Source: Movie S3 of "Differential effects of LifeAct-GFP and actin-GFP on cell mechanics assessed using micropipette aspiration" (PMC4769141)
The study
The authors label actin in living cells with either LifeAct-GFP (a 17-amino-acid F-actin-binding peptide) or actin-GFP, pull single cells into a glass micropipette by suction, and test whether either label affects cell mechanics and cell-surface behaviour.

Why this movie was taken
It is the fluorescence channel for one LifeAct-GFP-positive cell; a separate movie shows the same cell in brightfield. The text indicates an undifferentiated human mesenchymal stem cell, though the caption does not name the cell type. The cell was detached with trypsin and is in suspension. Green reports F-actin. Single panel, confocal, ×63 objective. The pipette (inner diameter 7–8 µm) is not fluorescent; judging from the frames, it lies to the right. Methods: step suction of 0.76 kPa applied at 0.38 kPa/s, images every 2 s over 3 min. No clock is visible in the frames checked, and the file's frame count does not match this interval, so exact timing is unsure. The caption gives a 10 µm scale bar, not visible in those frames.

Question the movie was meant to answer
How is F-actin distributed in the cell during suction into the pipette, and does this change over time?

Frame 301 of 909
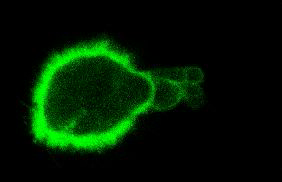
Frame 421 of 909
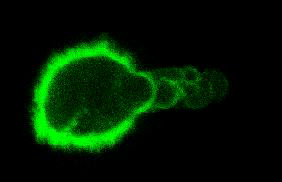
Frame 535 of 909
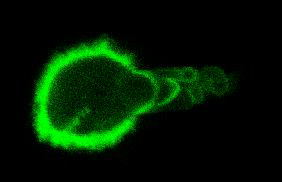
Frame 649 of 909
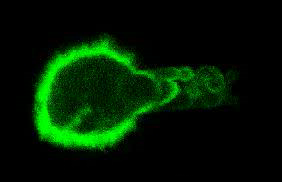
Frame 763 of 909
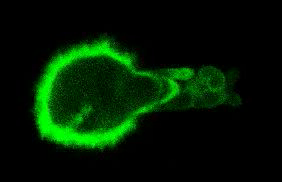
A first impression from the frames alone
Rimmed blebs creep back toward the cell body against steady suction while new membrane advances beyond them. Seen: after acquiring rims, the small flank bleb moves rearward while filling in, the first bleb's tip recedes slightly between about frames 301 and 441 and then holds, and the leading bleb's outer edge recedes slightly after about frame 466. Meanwhile the rear of the cell drifts slightly toward the pipette, so whole-cell backward drift does not explain it. The notes describe shrinkage of single blebs but not a shared rearward movement. Inference: rebuilt cortex contracts strongly enough to retract bleb by bleb under suction, possibly pushing cytosol into the weakest membrane ahead and so driving the next bleb. Compression by neighbours or tilting out of plane could mimic it.

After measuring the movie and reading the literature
Some older blebs shrink back while newer ones advance
In one stem cell sucked into a glass pipette, three older surface bubbles that had rebuilt an actin shell pulled back by about one to two micrometres, while newer membrane ahead of them was still drawn deeper; a second cell did the same, but in a third most bubbles stayed put.

Untested first: no myosin label, inhibitor or pressure trace exists here, so the cause of the motion is inferred, and it is seen clearly in only 2 of 3 multi-bleb LifeAct cells.

A stem cell held under suction blebs into the pipette: membrane tears off its actin cortex, balloons forward and acquires a new actin shell. The reader saw rimmed blebs creep back while newer membrane advances. In this cell, 3 of 3 named blebs do. The flank bleb moves from x=201.5 at frame 251 to 189.8 at frame 901, about 2 µm, while turning from ring to solid body. The first bleb's rim stays at 180.4 until frame 341, recedes to 173.4 by 591, then holds, later than the reader dated it. The leading bleb's rim goes from 225.6 to 219.3 while the farthest tip goes from 208 to 257. The original cortex advances meanwhile, so the first bleb is closed from both ends.

The brightfield film of the same cell shows the flank and front outlines receding and the glass shifting 0.2 to 2 px the other way. Drift is excluded; tilt is not fully excluded. The motion is not shared by all rims: of 24 row-band tracks, 14 go back, 5 hold and 5 go forward.

The favoured cause is ordinary bleb retraction by rebuilt cortex. The flank bleb's speed does not change when growth of the aspirated area more than halves, which argues against simple drainage into newer blebs. In S4 both blebs recede, the leading one with nothing detectable ahead. Against this, in S5 only 6 of 25 tracks go back and 15 hold, although holding rims brighten just as receding ones do. A rebuilt rim is therefore not enough to predict retraction. One unlabelled single bleb recedes 4 px and one actin-GFP bleb does not. The idea that retraction drives the next bleb has no support.

The source paper never uses the words retract, recede, shrink or contract, and Figs 1-4 and the movie still show no rim track. The nearest paper opened, PMC4769095 from the same group, lists 'one bleb with retraction' in aspirated chondrocytes and ties reduced retraction to slower actin remodelling, leaving multi-bleb cells out of its remodelling analysis. PMC4255193 reports whole-cell shortening in 8-10% of cells. What remains is small: compartment-by-compartment retraction behind an advancing front, seen here in one cell, with retraction also in a second. If it is common, aspirated length sums retraction and expansion.

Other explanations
Passive drainage of older blebs into newer, softer ones: about 0.2. For: flank recession starts near f251 as the lower bleb appears (about f260); S4 rim 1 recedes from about f300 as bleb 2 appears. Against: first-bleb rim waits until after f341, 80 or more frames after its successor began; flank speed ignores front growth; S4 leading bleb and S1 front recede with nothing detectable ahead. A bleb dimmer than the S4 detection floor, or out of plane, is not excluded.
Compression or rearrangement by neighbours: about 0.12. For: tight packing, and neighbouring rims move forward while others go back, as in rearrangement. Against: a dark cleft lies ahead of the flank bleb near the wall; the S4 leading bleb has no visible neighbour in front.
Out-of-plane tilt as sole cause: about 0.07. Brightfield outlines recede too, but both channels are two-dimensional.
Suction loss: about 0.05. Against: tip and old cortex advance here. Suction was not recorded; the tip is nearly still f701-851, and S1 and late S4 retreat at the very front, so a partial fall cannot be excluded there.
Glass or whole-cell drift: below 0.02; both shift the other way.

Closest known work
Nearest: PMC4769095 (opened in passages and Results/Discussion text; its figures not seen). Same lab, aspirated chondrocytes with LifeAct-TagGFP2; classes 'one bleb without retraction, one bleb with retraction or multiple blebs'; reduced retraction read as slower actin remodelling. Same: cortex reforms and a bleb retracts under suction. Left as new: several compartments of one multi-bleb cell going back while the front advances, since multi-blebbing cells were left out of its remodelling analysis.
PMC4255193 (opened): same lab, hMSC, 0.755 kPa; 8-10% of cells shorten from 120 to 180 s; cortex reforms in blebs; multi-blebbing makes remodelling hard to visualise. Whole-cell length only.
PMC4632591 (opened in passages): model of bleb retraction by cortex retraction plus membrane shrinkage, which may lead to further blebs. Theory, no multiple blebs, suction not found in the passages read.
PMC7817837 and PMC6391022: abstracts only.

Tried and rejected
Drift of glass or cell: opposite in sign. Repeated frames: each image is held for 10 file frames (8 in S5), so acquisitions were averaged. Rim brightening as a marker of retraction: rejected, since holding and advancing rims brighten too. Coupling of flank retraction to new-membrane growth: no usable relation. A rearward motion shared by all rims: rejected, 5 hold and 5 advance of 24 row-band tracks. Upper-edge threshold on the round bleb (rows 58-68) failed, jumping 140-212; rim-peak tracking used instead; the first attempt crashed. Brightfield tracking of the first bleb jumps between rims, so brightfield numbers are given only for the flank and front blebs. S5 track x=202 to 187.9 slid onto another feature; the ridge tracker gives 199.9 to 194.5. Row-band counts are by band and not by bleb, and one forward track (209.9 to 220.1) may switch rims.

